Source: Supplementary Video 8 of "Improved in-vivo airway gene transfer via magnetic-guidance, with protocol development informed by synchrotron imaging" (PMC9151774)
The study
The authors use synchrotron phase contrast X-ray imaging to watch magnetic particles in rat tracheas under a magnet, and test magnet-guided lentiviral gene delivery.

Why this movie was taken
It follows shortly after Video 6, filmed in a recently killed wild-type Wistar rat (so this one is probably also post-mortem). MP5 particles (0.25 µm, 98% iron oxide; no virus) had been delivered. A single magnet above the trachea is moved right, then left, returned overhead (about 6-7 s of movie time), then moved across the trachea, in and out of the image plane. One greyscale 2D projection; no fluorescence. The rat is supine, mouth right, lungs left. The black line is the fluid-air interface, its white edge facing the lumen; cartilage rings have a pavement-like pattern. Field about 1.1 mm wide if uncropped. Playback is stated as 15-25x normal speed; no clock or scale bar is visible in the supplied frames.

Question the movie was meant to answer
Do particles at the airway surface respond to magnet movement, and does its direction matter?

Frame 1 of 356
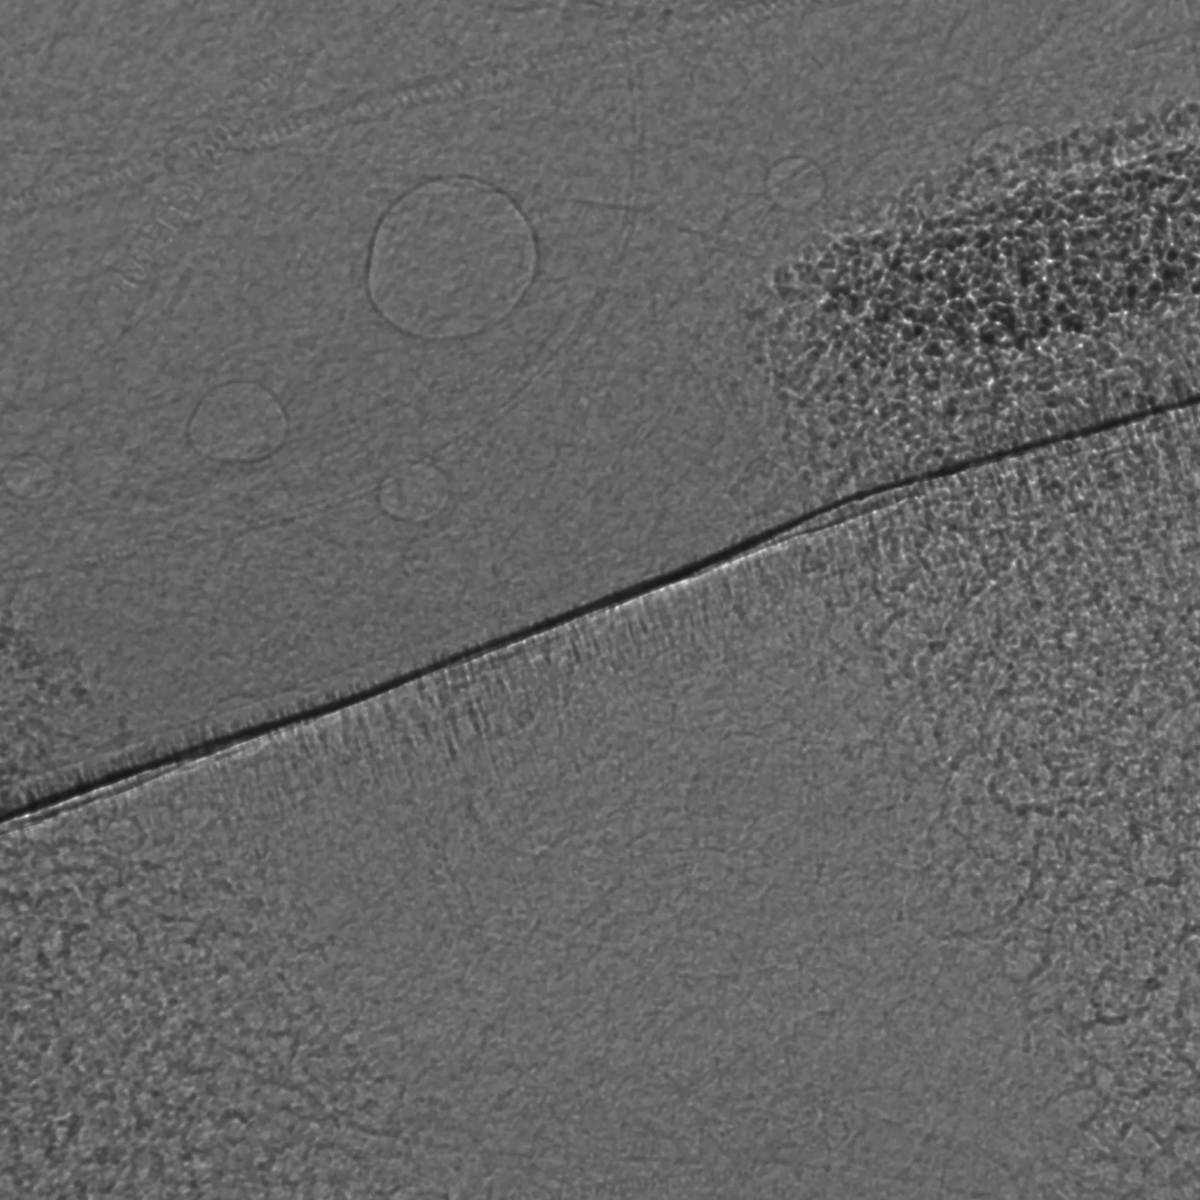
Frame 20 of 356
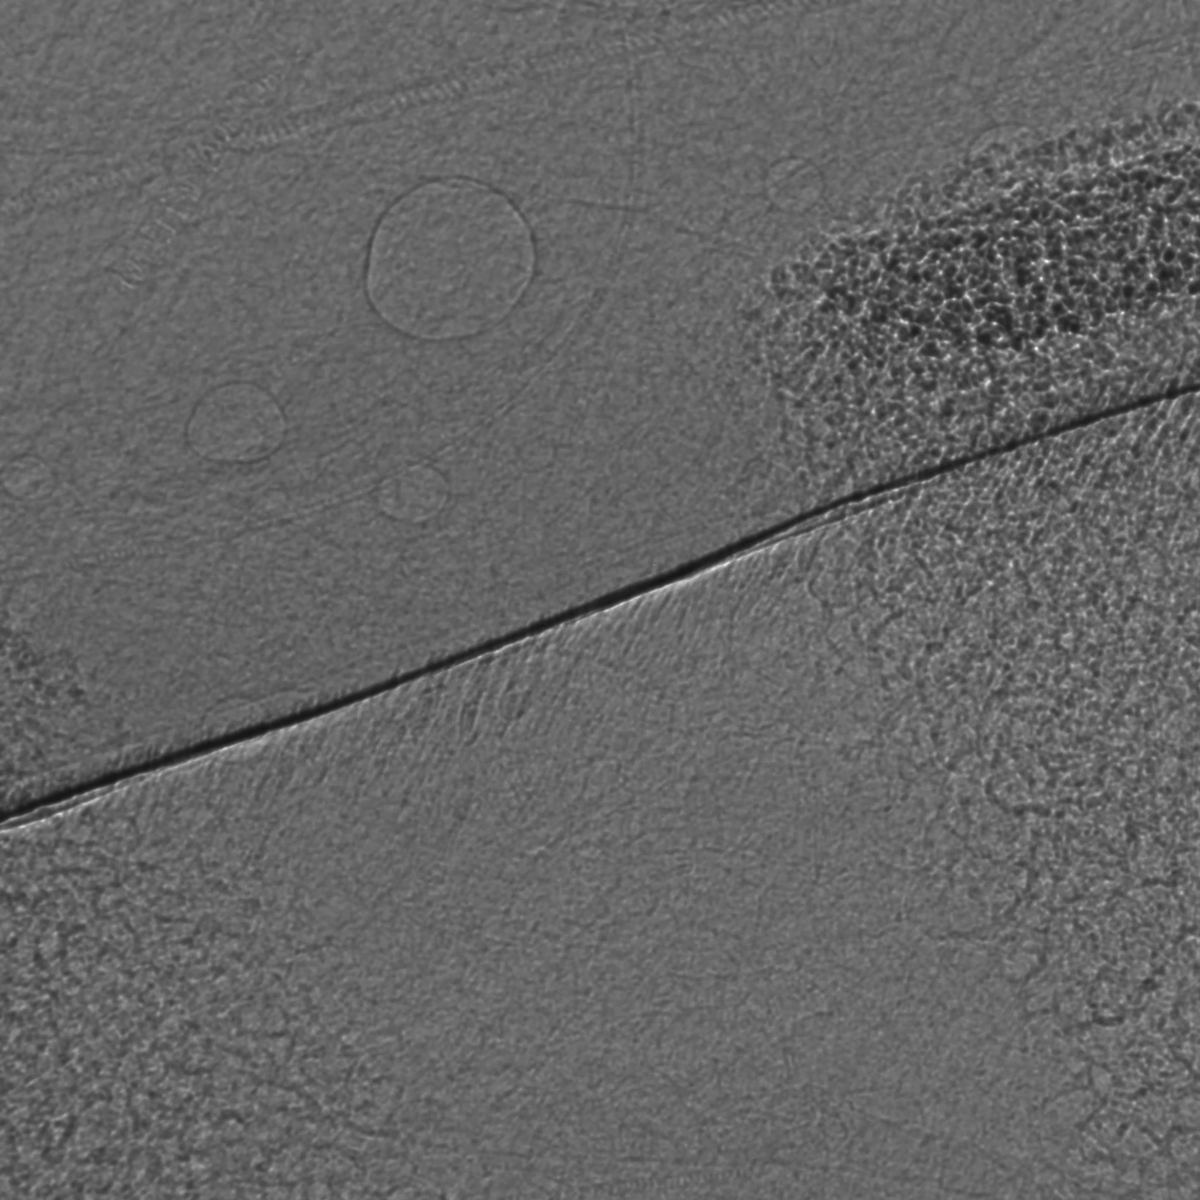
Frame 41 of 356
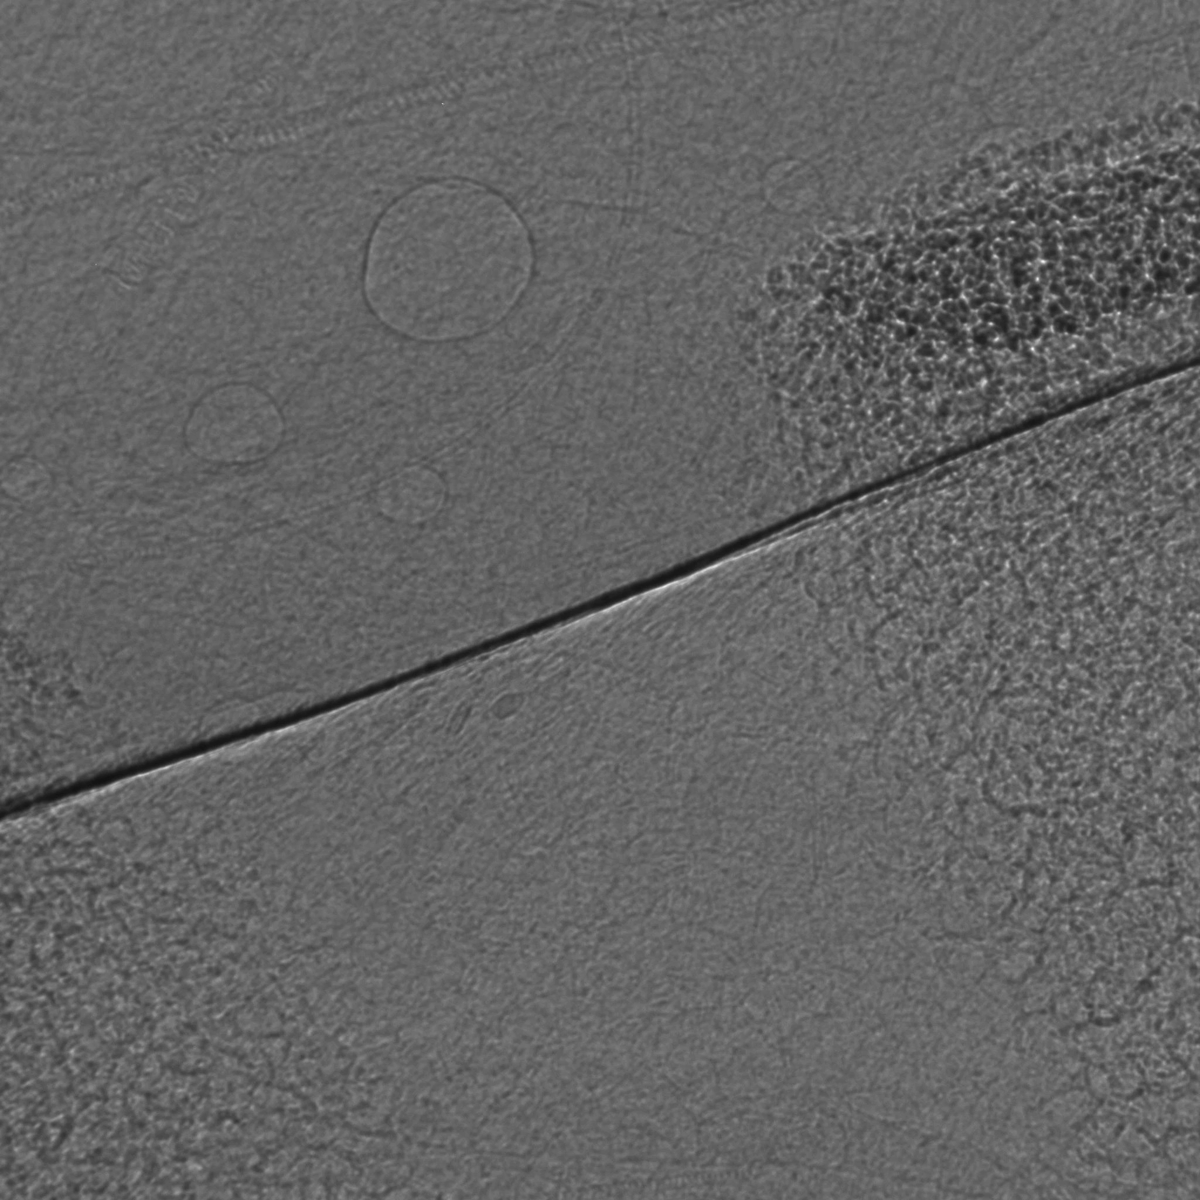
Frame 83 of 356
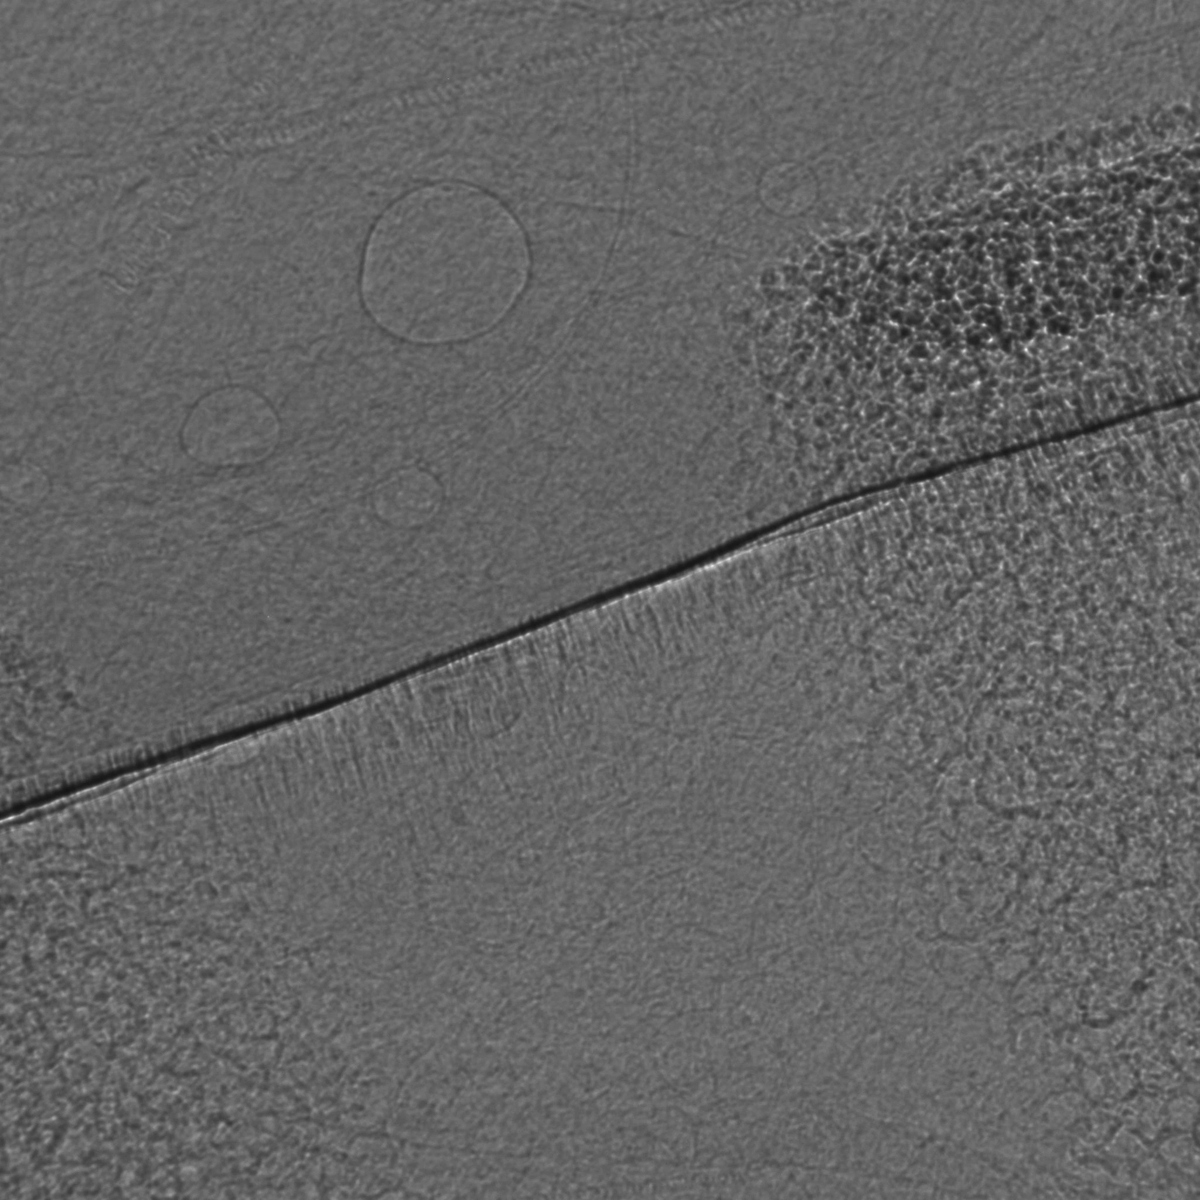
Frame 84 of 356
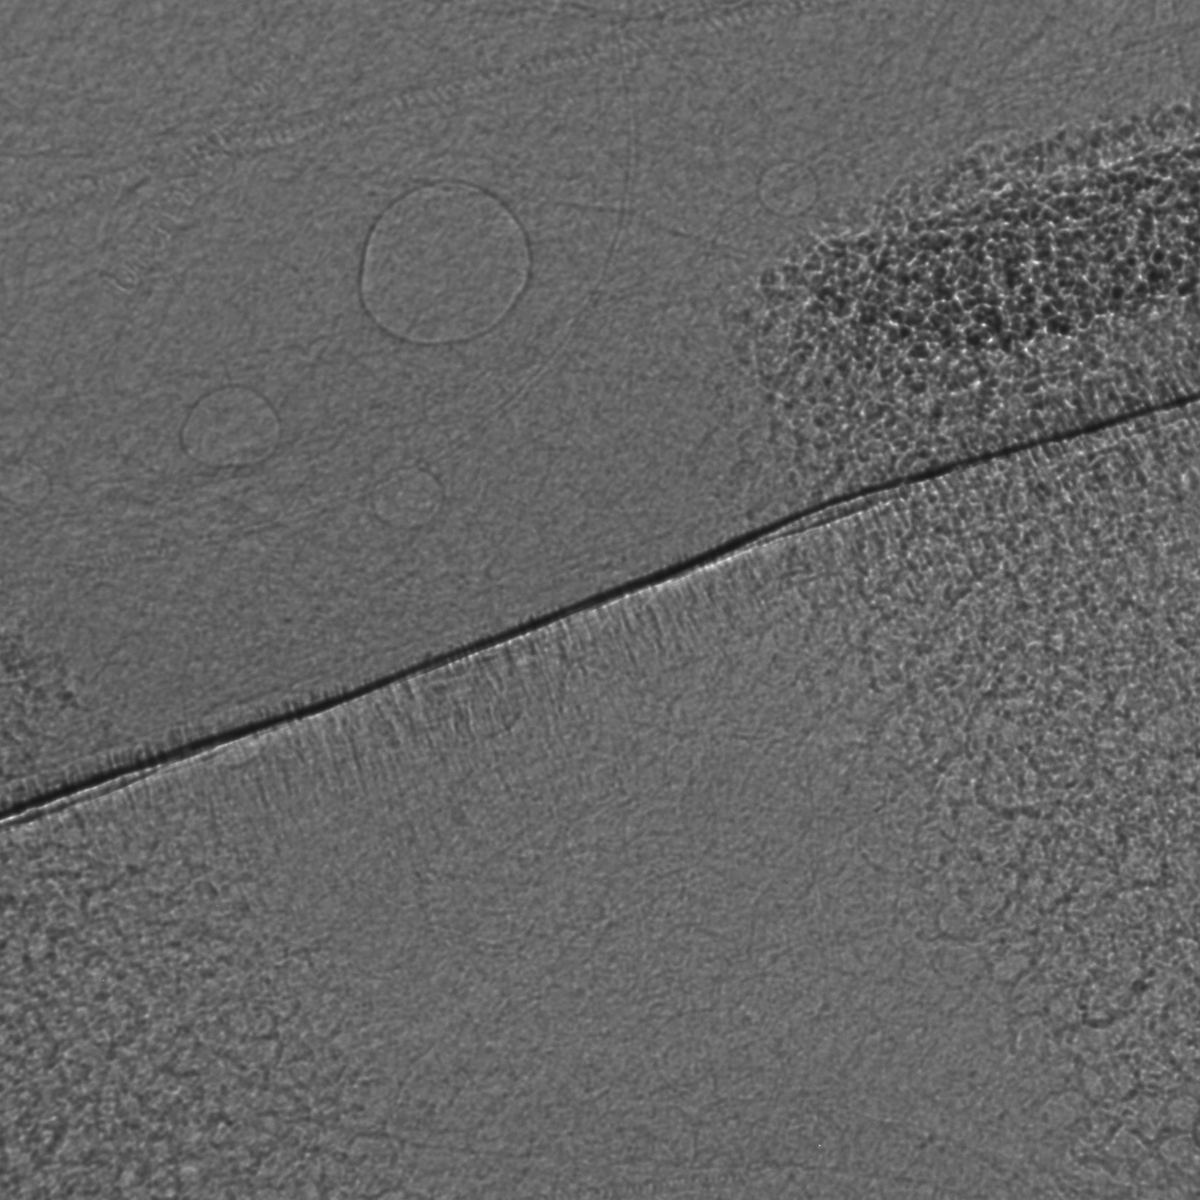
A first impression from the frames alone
Many MP5 chains may lie in the liquid film on the curved side walls, not stand out into air. Frames: besides the bristles that meet the interface line, fainter streaks lie deeper over the lumen and do not visibly reach it (for example frames 11-21 and 122-143). They turn with the rest, and speckles fill the same deep region near frames 203 and 264. Established: a side view projects a curved tube, so its line marks only the tangent edge, and surface tension strongly resists thin wet chains of submicron particles protruding into air. Inference: many apparent hanging bristles may be chains immersed in the film off the midline. They would pivot within the film when the magnet moves along the airway, and be seen end-on when it moves across. This would change the reading from spikes in the lumen to particles kept against the epithelium, which matters for vector contact. The bristles that begin at the line remain compatible with protrusion.

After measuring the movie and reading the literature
Some magnetic strings probably hug the windpipe wall
Some magnetic strings that seem to hang in the air of a dead rat's windpipe are probably attached to its curved side wall and at least partly wet, an arrangement that the source paper's own diagram already draws.

What cannot be settled comes first: the movie is a single projection, so no test here gives true depth, and immersion between the cartilage rings was not tested.

In this movie of a rat trachea, probably post-mortem, strings of magnetic particles swing as a magnet moves. The first reader saw fainter streaks that do not reach the air-fluid line and proposed that many lie in the wet lining of the side walls.

The streaks are there, but most strings do begin at the line. With the magnet overhead, 30 of 48 start within 30 pixels of it and 18 start deeper, only 7 beyond 60 pixels. The deeper ones turn with the main bristles, with falling clarity, to roughly 150 micrometres. Tracing is weak evidence, because a faint string may fade before it reaches the line.

The crosswise magnet move is the better test. A string rooted at the top of the tube and turned along the X-ray beam should collapse onto the line. Instead extra speckle appears about 90-200 micrometres below it in 5 of 5 averages taken then, and in none of 9 taken otherwise. It is confined to one left-centre region; the right lumen shows none. In a second episode 7 of 23 deep dots return, against 0-4 by chance; 16 do not, and control texture also correlates somewhat. This favours some strings being rooted off the midline there. It does not show that most are.

That they are wet is inferred. Near the right ring, strings are visible on the fluid side of the line, which shifts by up to 45 micrometres with string tilt. Between rings the line hardly moves, and bristles there may be in the film, tent it, or protrude. A mixed population fits best.

Several measurements failed to help: row shifts with depth, simple dot counts and alignment of streaks on dots. I also withdraw a claim that one bar pair was tissue already present in Video 6; a template match did not support it.

The paper already holds the idea. Figure 10 draws strings in the fluid layer round the wall; the Video 3 legend gives the projection argument; the text says 'within the airway surface' and describes fluid depth changes in Video 7. It concedes that two-dimensional imaging cannot tell wall from free lumen. The magnet's 30 degree tilt along the beam (Figure 3) also foreshortens strings. Searches found no closer report. Interest is low.

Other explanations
Rivals are not exclusive. (a) All strings hang from the ventral midline into air (0.1): fits the 30 of 48 beginning at the line and the decline with depth; against it, deep end-on speckles in 5 of 5 windows. (b) Mixed: midline strings rooted in film with tips tenting or piercing the surface, plus some side-wall strings (0.5, the fullest account): fits strings on both sides of the line, the moving interface and the patchy speckles. (c) Upper part of a string lost in the white fringe or noise (likely for the 11 of 48 beginning at 31-60 px; 0.3 for the 7 deeper): cannot be excluded by tracing, does not explain speckles. (d) Strings slide sideways along the wall, so speckle depth is not the overhead base depth (0.2): the paper reports no dragging on living airway, but this animal was dead and 16 of 23 dots were not re-found. (e) Strings loose in a lumen fluid pool or elsewhere in the beam path (0.1): the authors leave free lumen open. (f) Tissue or fixed image texture (under 0.05 for the whole effect): fails for turning streaks and for speckles that come and go, but may account for single dots and for a bar pair that did not seem to turn.

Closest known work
Nearest: PMC9151774, the source (opened in passages, with Figs 3, 6, 7, 8, 10 and legends). Same: strings in the wall fluid layer (Fig. 10d), projection argument (S3 legend), end-on tips (S8). Left as new: only the S8 numbers here. PMC3559635 (opened in passages): X-ray airway surface liquid depth in mouse trachea, one projection of a tube; no magnetic particles. PMC5126789 (opened in passages): magnetofection through sputum on airway cells; no strings. PMC5356190 (not opened; title and abstract): magnetic field moves a thin ferrofluid film; no airway.

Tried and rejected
Bar pair in Video 6 frame 5: in the first draft I called it the same as a non-turning pair in this movie. A template match gave r=0.31-0.39 at inconsistent offsets in 5 of 5 frames, so the identity is withdrawn; leaving out that zone changes little (48 of 51 streaks kept). Shear with depth to find pivots: shifts fell with depth and correlation with fixed texture was 0.9+, so unusable; taken at face value it does not show deep strings moving. Speckle repeat with one shared background: control bands also correlated 0.5-0.6; redone with separate backgrounds. Simple dot counts did not separate conditions. Aligning overhead streaks on 28 end-on dots: no clear signal. Earlier texture comparison used unequal frame numbers; redone with six each and held. First registration run failed.

